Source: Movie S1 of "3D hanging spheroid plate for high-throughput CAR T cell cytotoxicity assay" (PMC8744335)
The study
The authors built a 24-well plate in which tumour cells form spheroids in hanging drops, T cells are added to the drop, and the spheroid is later dropped into a well that can be tilted. They use it to test human T cells engineered with a chimeric antigen receptor (CAR) that recognises HER2.

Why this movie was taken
It shows the co-culture step. A spheroid of BT474 cells (human HER2-positive breast carcinoma; about 3,000 cells seeded, grown about 2 days) is kept in the plate with HER2-CAR T cells at an effector to target ratio of 4:1 (about 12,000 T cells). Single panel, apparently transmitted light; no stain or fluorescent marker is mentioned. The caption gives a 24 h treatment; the movie appears to cover this period, but the frame interval is not stated and no clock is visible in the frames supplied. No untreated or mock T cell control is shown. Scale bar 500 µm.

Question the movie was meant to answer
What happens to the spheroid and the cells around it during co-culture with HER2-CAR T cells?

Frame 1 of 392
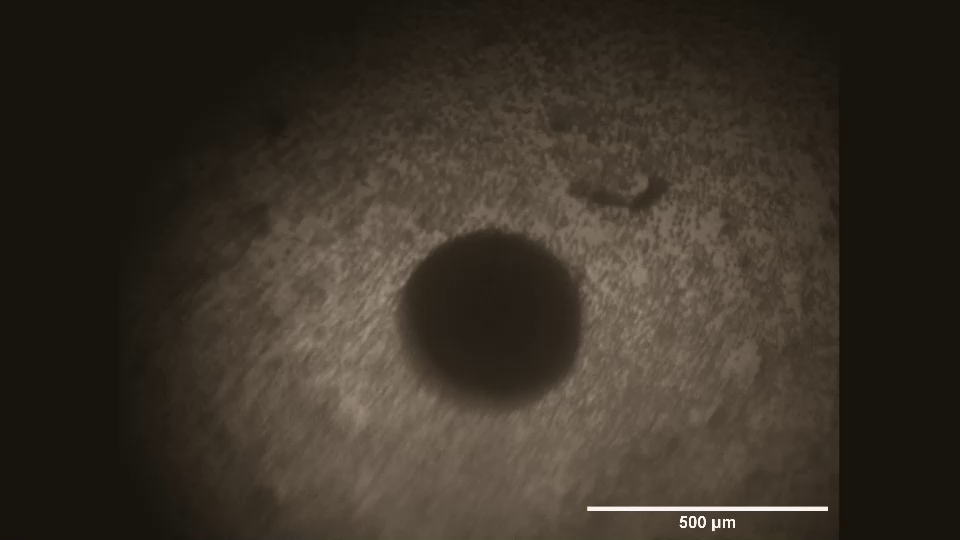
The BT474 tumour cells have packed into a single compact, nearly round spheroid about 380 µm across, so thick that almost no transmitted light gets through it. In such aggregates E-cadherin junctions generally hold the carcinoma cells together, and cells in the interior are shielded from whatever arrives from the medium. The HER2-CAR T cells are the other half of the system. They are probably most of the fine dark specks, roughly one cell wide, scattered over the curved floor of the drop, though without a label dead or loose tumour cells cannot be excluded.

From other work, a CAR T cell that binds HER2 forms a synapse, releases perforin and granzymes, secretes cytokines such as IFN-γ, and may then cluster and divide. Killing should therefore start at the spheroid surface, where T cells must first arrive by settling and crawling. The movie tests whether this contact erodes or loosens the spheroid.

At this point the encounter looks early. The spheroid margin is smooth and unbroken, with no shed fragments or obvious T cell cuff, and the specks are mostly dispersed. One crescent-shaped clump nearby may be aggregated cells or debris. The opaque core hides any death inside.

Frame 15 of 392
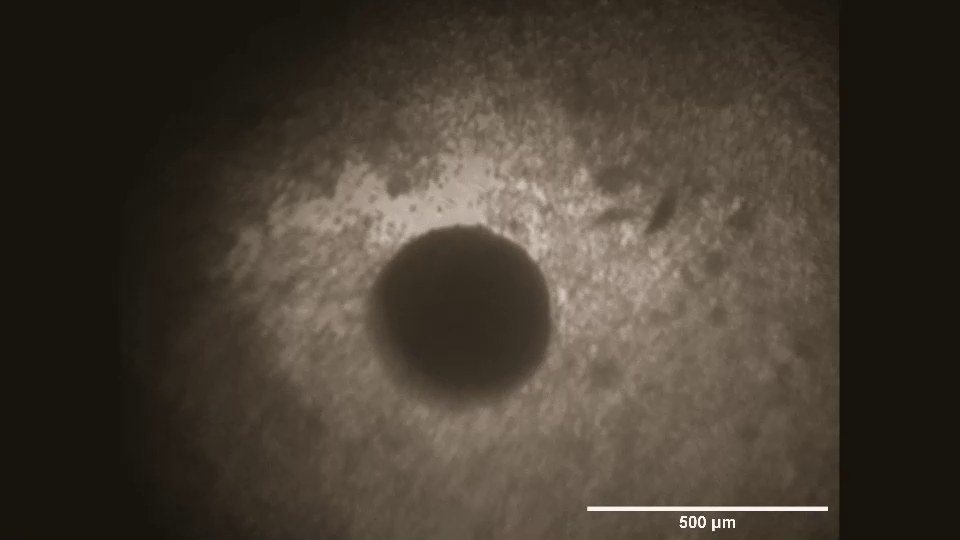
The settled cells, probably mostly T cells, are starting to gather into clumps, and their layer beside the tumour has torn open. The crescent-shaped aggregate separates into smaller pieces, and several new rounded clumps, tens of micrometres wide, appear on the side of the drop where it lay. In other work, activated T cells stick to one another through LFA-1 and ICAM-1, so early clustering is a plausible cause, although passive settling could also pack them.

The clearing opens abruptly at the end of the interval, just as the spheroid shifts by roughly 60 µm, leaving only scattered single cells and a small clump there. Such a sudden, joint movement suggests a loosely cohesive layer being pulled or swept aside by the drop's fluid, rather than individual crawling or killing. The gap also shows that the specks form a nearly continuous carpet, denser than I first described.

The spheroid keeps its diameter and smooth margin, so erosion is not yet visible.

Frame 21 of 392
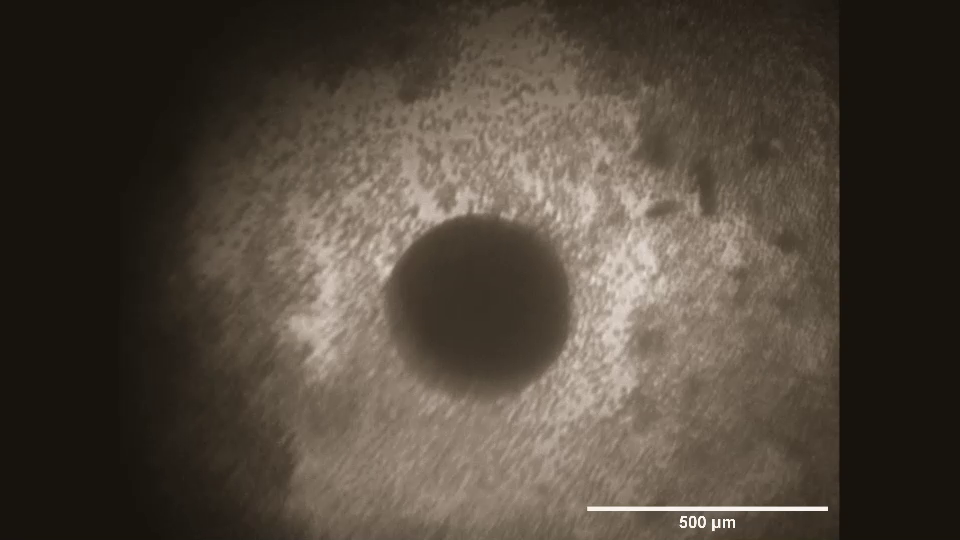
The cell carpet, probably mostly T cells, keeps breaking up and redistributing, so the tumour now sits among loose single cells instead of beside one torn gap. The opening first widens, with few cells inside. Separate cells then spread back into it while new thin areas appear on other sides of the spheroid, though sharper focus makes singles easier to see. Denser sheets remain farther out with abrupt edges, and the clumps near the old crescent shift outward, which fits cells sticking to one another.

The spheroid first keeps sliding the same way by about 50 µm, then jumps about 90 µm back in a single step, which returns it close to where it started. Fluid motion or handling of the drop would explain such a sweep and return, with the curved drop floor perhaps guiding the tumour back to a resting place. The refilling is more gradual. If the frames span 24 h evenly, this interval is about 22 min, long enough for T cells, which crawl at roughly 5–10 µm/min elsewhere, to contribute. Crawling and drift cannot be separated here.

Some cells lie against the tumour margin, but binding is unproven. The spheroid keeps its size and compact outline, so killing is not yet evident.

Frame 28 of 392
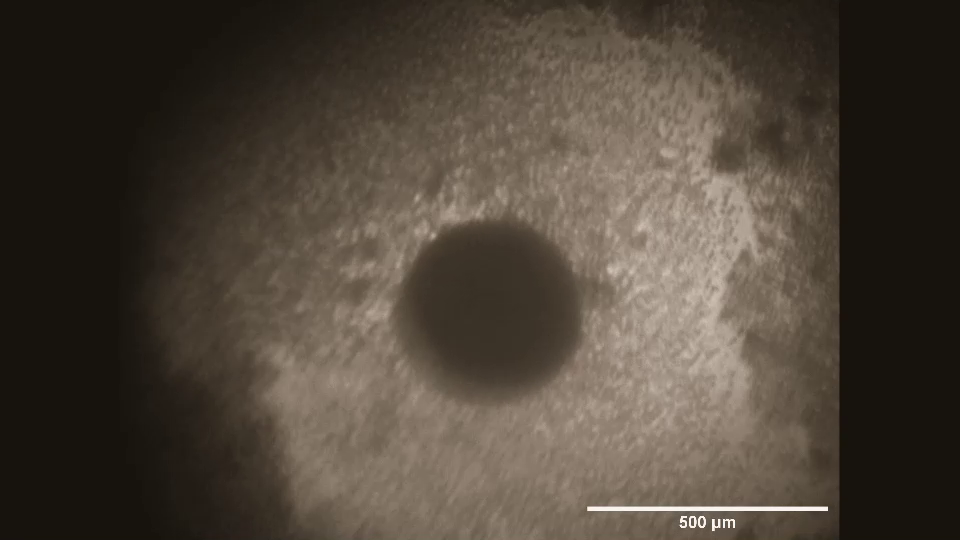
Clumps of settled cells, probably mostly T cells, are now reaching the tumour as groups. One aggregate, roughly 80–120 µm long, separates from the dense sheet, crosses about 130 µm in the last few frames and meets the spheroid's edge, becoming more compact on the way. Smaller clumps gather on the opposite flank. If frames span 24 h evenly, the large clump covers about 12 µm/min, which is fast for a cluster to crawl as one body. Sliding down the curved drop floor, where the spheroid probably rests at the lowest point, or being carried by flow is more likely than chemotaxis.

Meanwhile the sheet's edge retreats about 200 µm from the tumour, and single cells fill the opening into a more even carpet. Inward clumps and an outward edge hint at circulating fluid, possibly at different depths.

The collision could deliver many CAR T cells at once, but overlap in projection does not prove HER2 binding. The spheroid stays about 380 µm wide and unbroken.

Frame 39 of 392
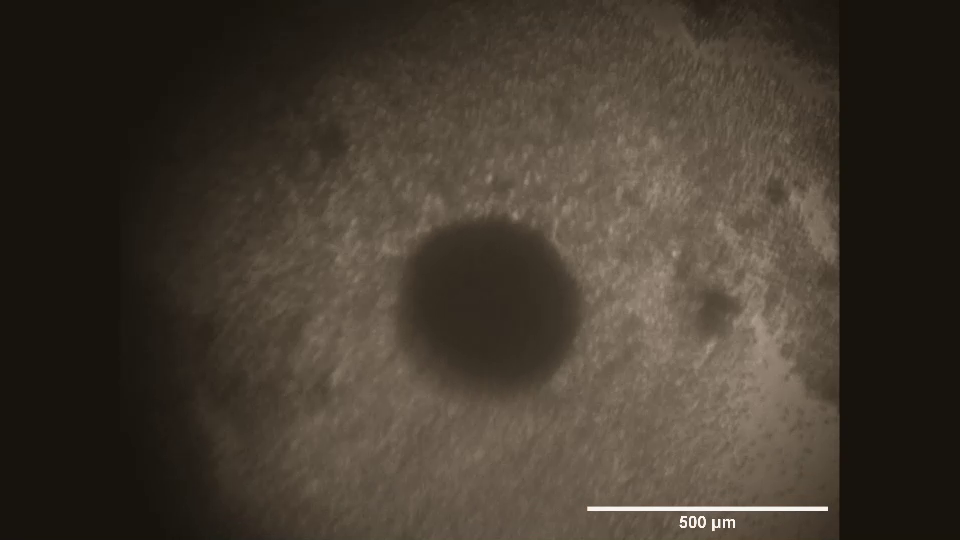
The cells around the tumour, probably mostly T cells, keep circulating in the drop, so the spheroid's exposure to clumps changes back and forth. The clump that met its margin shrinks to a small bump and then cannot be distinguished. It may have spread onto the surface, passed beneath the opaque tumour or drifted off, so lasting attachment is unproven.

The dense sheet first withdraws outward and single cells occupy the clearing. Later the sheet returns, and a compact clump about 80 µm wide appears. A similar but blurrier clump then lies nearer the tumour, still over 200 µm from its edge. If it is the same one, it moved about 220 µm in two frames, roughly 30 µm/min if frames span 24 h evenly, too fast for crawling. This reversal favours fluid circulation over the steady downhill sliding I proposed.

The spheroid hardly moves and stays about 380 µm wide. Its margin is slightly less even, but focus could explain that, so killing is not yet evident.

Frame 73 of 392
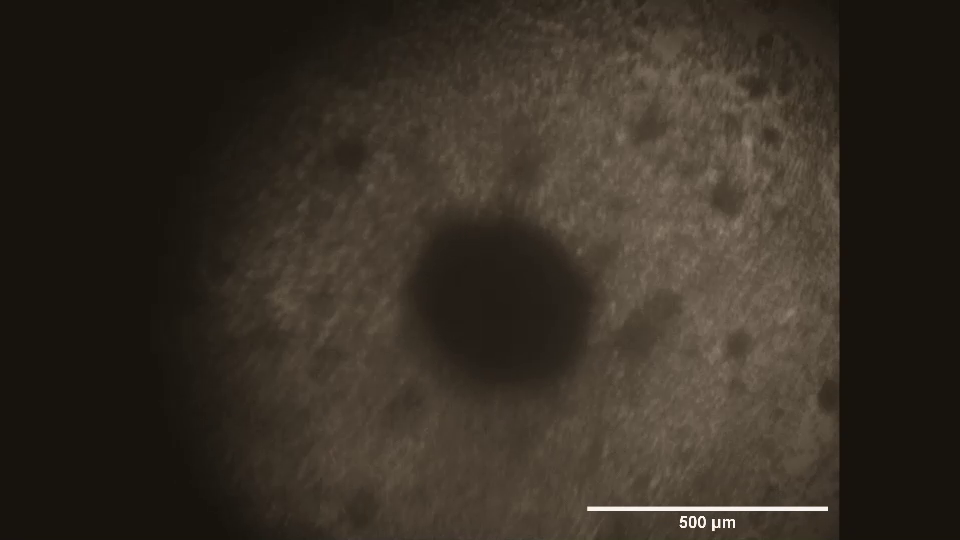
The settled cells, probably mostly T cells, now surround the tumour as an almost continuous carpet containing many separate clumps. The cell-poor opening fills early in the interval, and rounded clumps, mostly 40–80 µm wide, become apparent on all sides. Many lie hundreds of micrometres from the spheroid, so clumping does not seem to require contact with it at that moment. Adhesion between T cells already activated during manufacture could explain this, as could clumps returning from the tumour or loose tumour cells seeding them.

The circulation is intermittent: midway, several clumps nearly hold their positions, then the pattern rearranges. By the end, an elongated aggregate about 170 µm long, perhaps two clumps joining, lies roughly 50 µm from the tumour.

The spheroid remains about 380 µm wide, but its outline becomes more angular, with small shadows along its margin. Clumps touching or overlapping it are likelier than erosion, since focus varies and no fragments separate. Killing remains unproven.

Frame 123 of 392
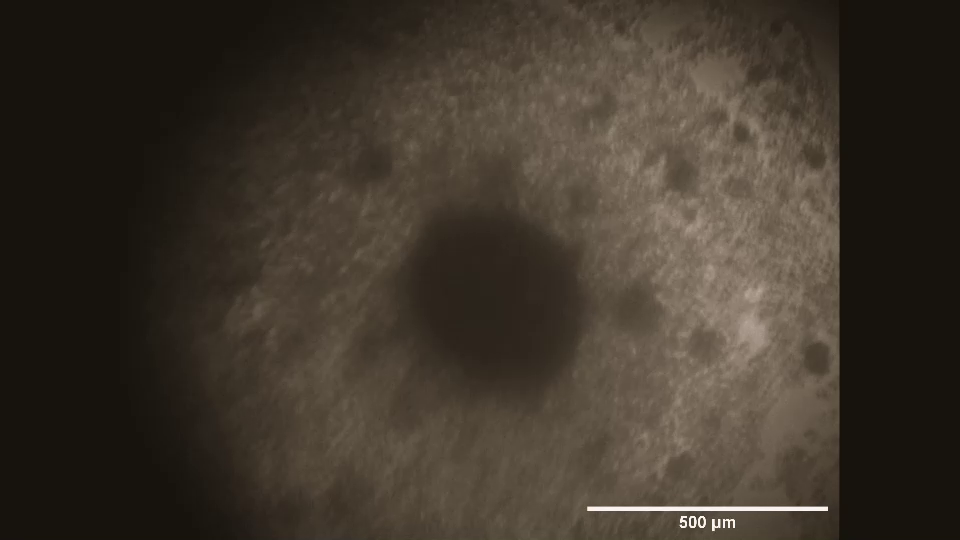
The cell carpet, probably mostly T cells, is now slowly drawing in toward the tumour and condensing, and part of it is also turning. Clumps on several sides of the spheroid shift inward by about 40–70 µm, those on the clearest flank keeping their order relative to one another. On the upper part of that flank they also slide sideways by up to about 100 µm, counter-clockwise in this view, while the opposite flank barely turns. If the frames span 24 h evenly, that takes about 3 h, or roughly 0.2–0.6 µm/min, far slower than the earlier jumps. Such shared movement suggests the whole layer slides or contracts, which partly revives the downhill settling I had set aside. Slow residual flow would explain the sideways part, and drop shrinkage could also contribute, so this is not evidence of chemotaxis.

On the same flank, cell-poor gaps open in the carpet and persist beside dense clumps, as expected when cells that stick together pull away from thinner regions. The elongated aggregate near the tumour becomes a rounder mass about 100 µm wide, probably by adhesive compaction, though turning or defocus could mimic this.

The spheroid remains about 360–380 µm wide. Shadows along its blurred margin may be clumps docking, but no fragments separate, and killing remains unproven.

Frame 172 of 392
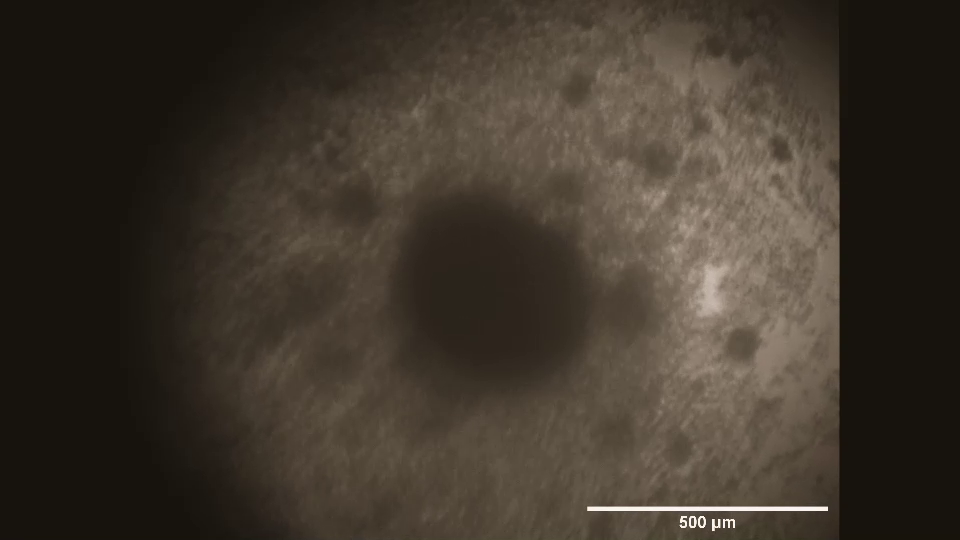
The carpet, probably mostly T cells, keeps contracting toward the tumour while it swirls around it. The clump on the outer flank travels inward by about 155 µm, roughly 0.9 µm/min if frames span 24 h evenly. A gap in the carpet moves in with its neighbours, and cell-free space widens behind the carpet's outer edge. Clumps on all sides now shift around the spheroid in the same counter-clockwise sense, by a typical 60 µm sideways against about 30 µm inward. This coherence favours slow circulation carrying a cohesive layer, together with sliding toward the drop's low point, over individual chemotaxis.

Convergence brings clumps together: two beside the tumour meet midway, form an elongated mass, then round into one about 100 µm wide, almost touching the spheroid. Adhesion between activated T cells could drive such fusion, though overlap at different depths could mimic it.

The spheroid's blurred shadow broadens from about 360 to 390–400 µm, and a separate shadow above it merges into the outline. Docked or overlapping clumps and defocus probably explain this; swelling or loosening is possible. No fragments separate, so killing remains unproven.

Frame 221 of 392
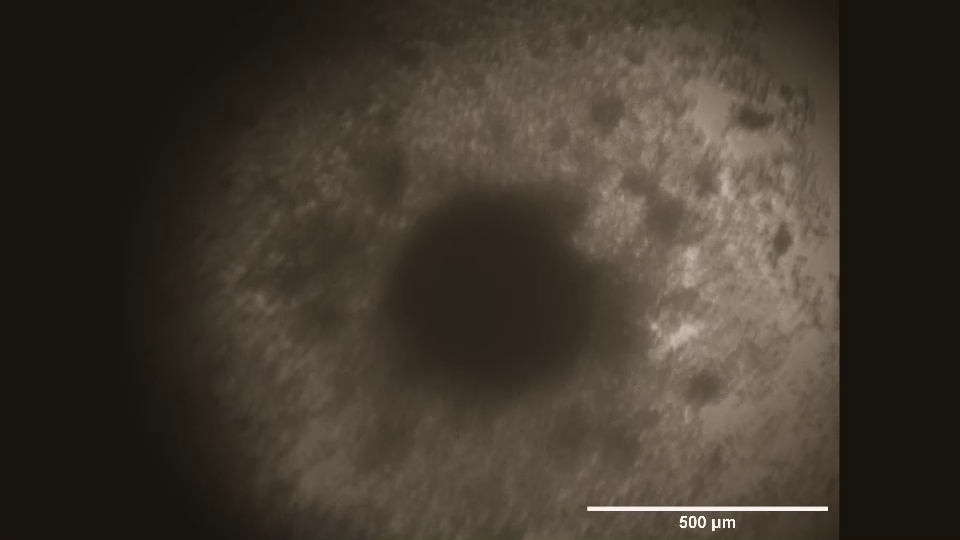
Cell clumps, probably mostly T cells, now gather against the tumour itself and turn its outline lopsided. The mass about 100 µm wide on the nearest flank closes its narrow gap and merges with the spheroid's shadow in the first part of the interval, and a second clump later forms a shoulder on the upper side. A notch between them shows that these are local additions, not uniform swelling. Staying there over successive frames favours docking, although overlap at different depths remains possible.

The swirl meanwhile reverses: on every side the carpet now turns clockwise around the tumour, undoing the earlier counter-clockwise drift. Clumps shift about 80–120 µm, roughly 0.4–0.7 µm/min if frames span 24 h evenly, and still move partly inward. T cells homing on the tumour would have no reason to change rotational sense together, so the reversal points strongly to slow flow carrying a cohesive layer. The inward part persists whichever way the layer turns, so settling, contraction or attraction could still contribute to it. Cell-poor patches open beside the new shoulder as the sheet gathers into clumps.

With its lobe, the shadow spans about 520–550 µm, but the blurred core broadens only slightly. HER2 engagement would be plausible at such contacts, yet no fragments separate, so killing remains unproven.

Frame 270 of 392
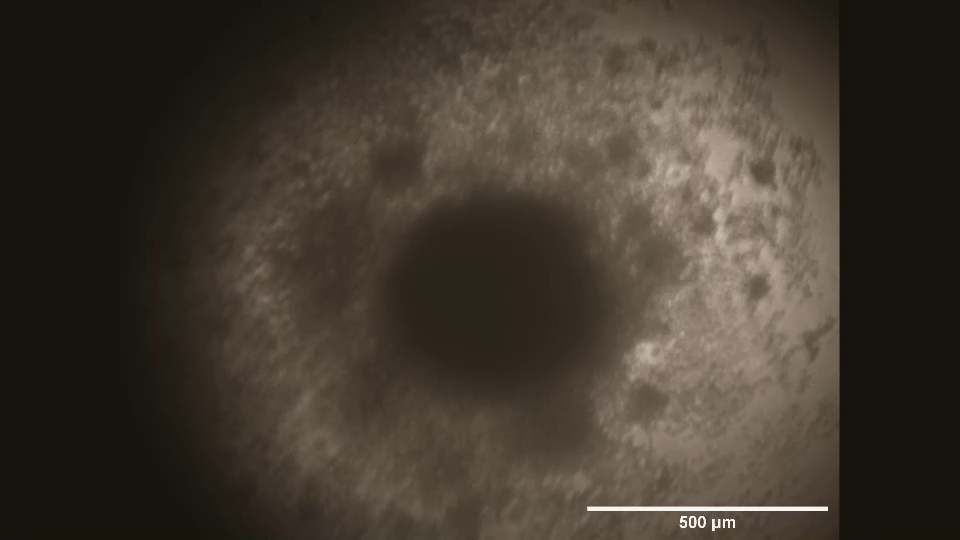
The clumps docked on the tumour, probably mostly T cells, are being smoothed into its outline, so the lopsided spheroid becomes rounder again. The notch between the upper shoulder and side lobe shallows and fills in the first half of the interval and stays filled. The lobe shrinks to a soft halo while the dark core broadens, to very roughly 450–480 µm. Clumps that spread over and adhere to the surface would do this, and CAR–HER2 binding could strengthen that adhesion. Rotation of the aggregate, or a clump sliding beneath it, could look the same.

The same swirl continues supplying cells. Outer clumps travel about 85–130 µm around or toward the tumour, roughly 0.5–0.7 µm/min if frames span 24 h evenly, while those on the opposite flank shift much less. Two faint clumps below the spheroid appear to join into one mass against its lower margin.

The lost lobe therefore suggests compaction rather than tumour loss. No fragments separate, and killing remains unproven.

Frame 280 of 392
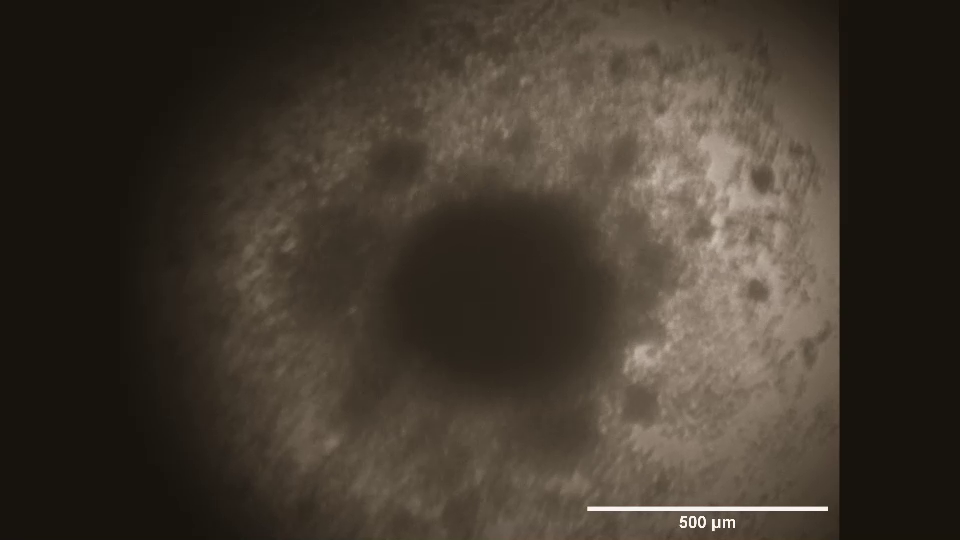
The system is nearly steady over this short interval: the tumour and its docked clumps hold their arrangement while the surrounding carpet, probably mostly T cells, keeps creeping in the same rotational sense. The outermost clumps shift only about 10–25 µm, roughly 0.2–0.7 µm/min if frames span 24 h evenly. This matches the earlier slow swirl and continues to favour a cohesive layer being carried along over cells homing individually. The clump on the upper side of the tumour hardly moves, so the drift remains uneven around the drop.

The mass against the lower margin stays in place, and the filled notch does not reopen. That persistence modestly supports adhesion over a passing overlap, although it cannot show that the CAR has bound HER2. A few small clumps above the tumour look more distinct, which could be continued aggregation or a slight focus change.

The dark core remains very roughly 450–480 µm wide, with no shedding or loosening. Killing inside it would be invisible here.

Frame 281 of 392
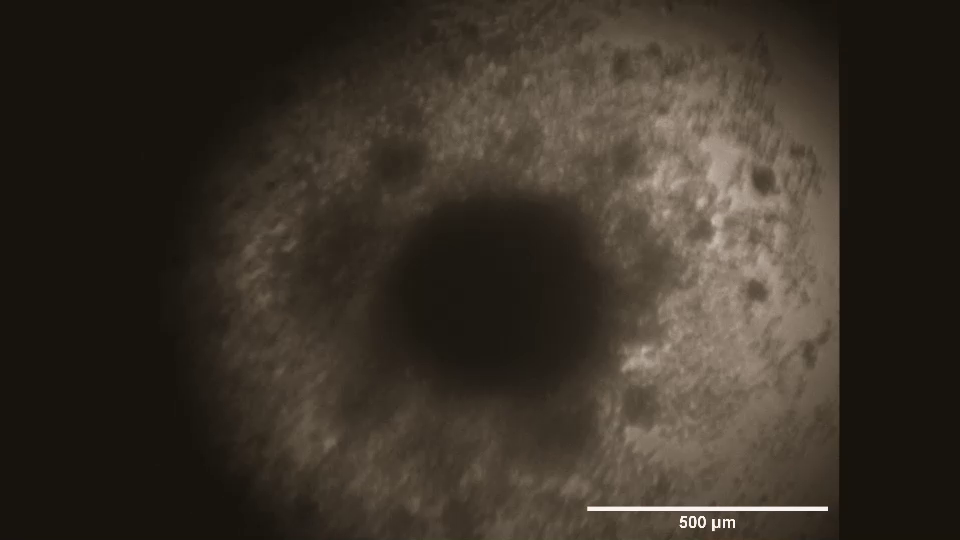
The cells and tumour stay essentially in place over this single interval, about 4 min if frames span 24 h evenly. The outer clumps, probably mostly T cells, move no more than about 5 µm, and the carpet on the far flank keeps the same pattern of cells and gaps. The clumps docked on the tumour also keep their arrangement.

The dark border on that far flank seems to advance by roughly 100 µm, but the cells beside it do not move with it. The whole view dims by about the same amount everywhere, so this is a change in light or exposure, and not a retreat of the carpet or a change in the drop. The cells give no sign of a new flow or disturbance.

The tumour's shadow looks slightly darker and tighter for the same reason, so this is not evidence of shrinkage or killing.

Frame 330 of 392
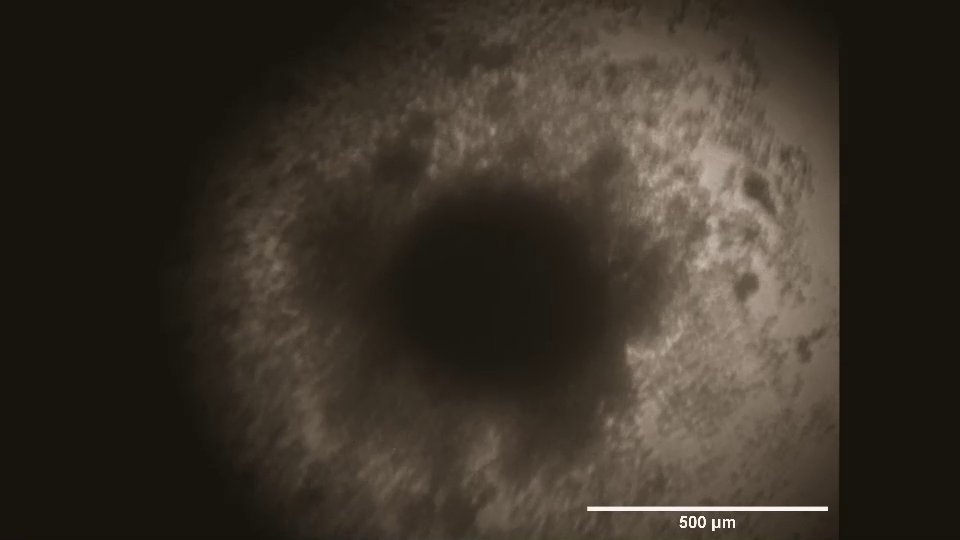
Cell clumps, probably mostly T cells, continue to accumulate against the tumour, building an irregular, lobed cuff. The clump beside its lower flank creeps inward by only about 30 µm in the first half of the interval, roughly 0.35 µm/min if frames span 24 h evenly, while the gap between it and the dark mass there fills in. It then merges with that mass and remains indistinguishable from it. On the adjacent flank, diffuse cells condense into a darker shoulder, with a thin cell-poor notch persisting between the two masses.

Farther out, most clumps shift only about 10–25 µm over about 3 h, so the swirl has nearly stalled there. One outer clump stretches to about 90 µm, perhaps by joining neighbours. Local adhesion and contraction now explain the inward gathering better than drop-wide flow, though CAR–HER2 binding remains unproven.

The ragged margin could instead include loosened tumour cells, but the visible joining of a clump from outside favours accretion. The opaque core, very roughly 440–470 µm, does not shrink, and no pieces visibly leave it; overlying cells could conceal killing.

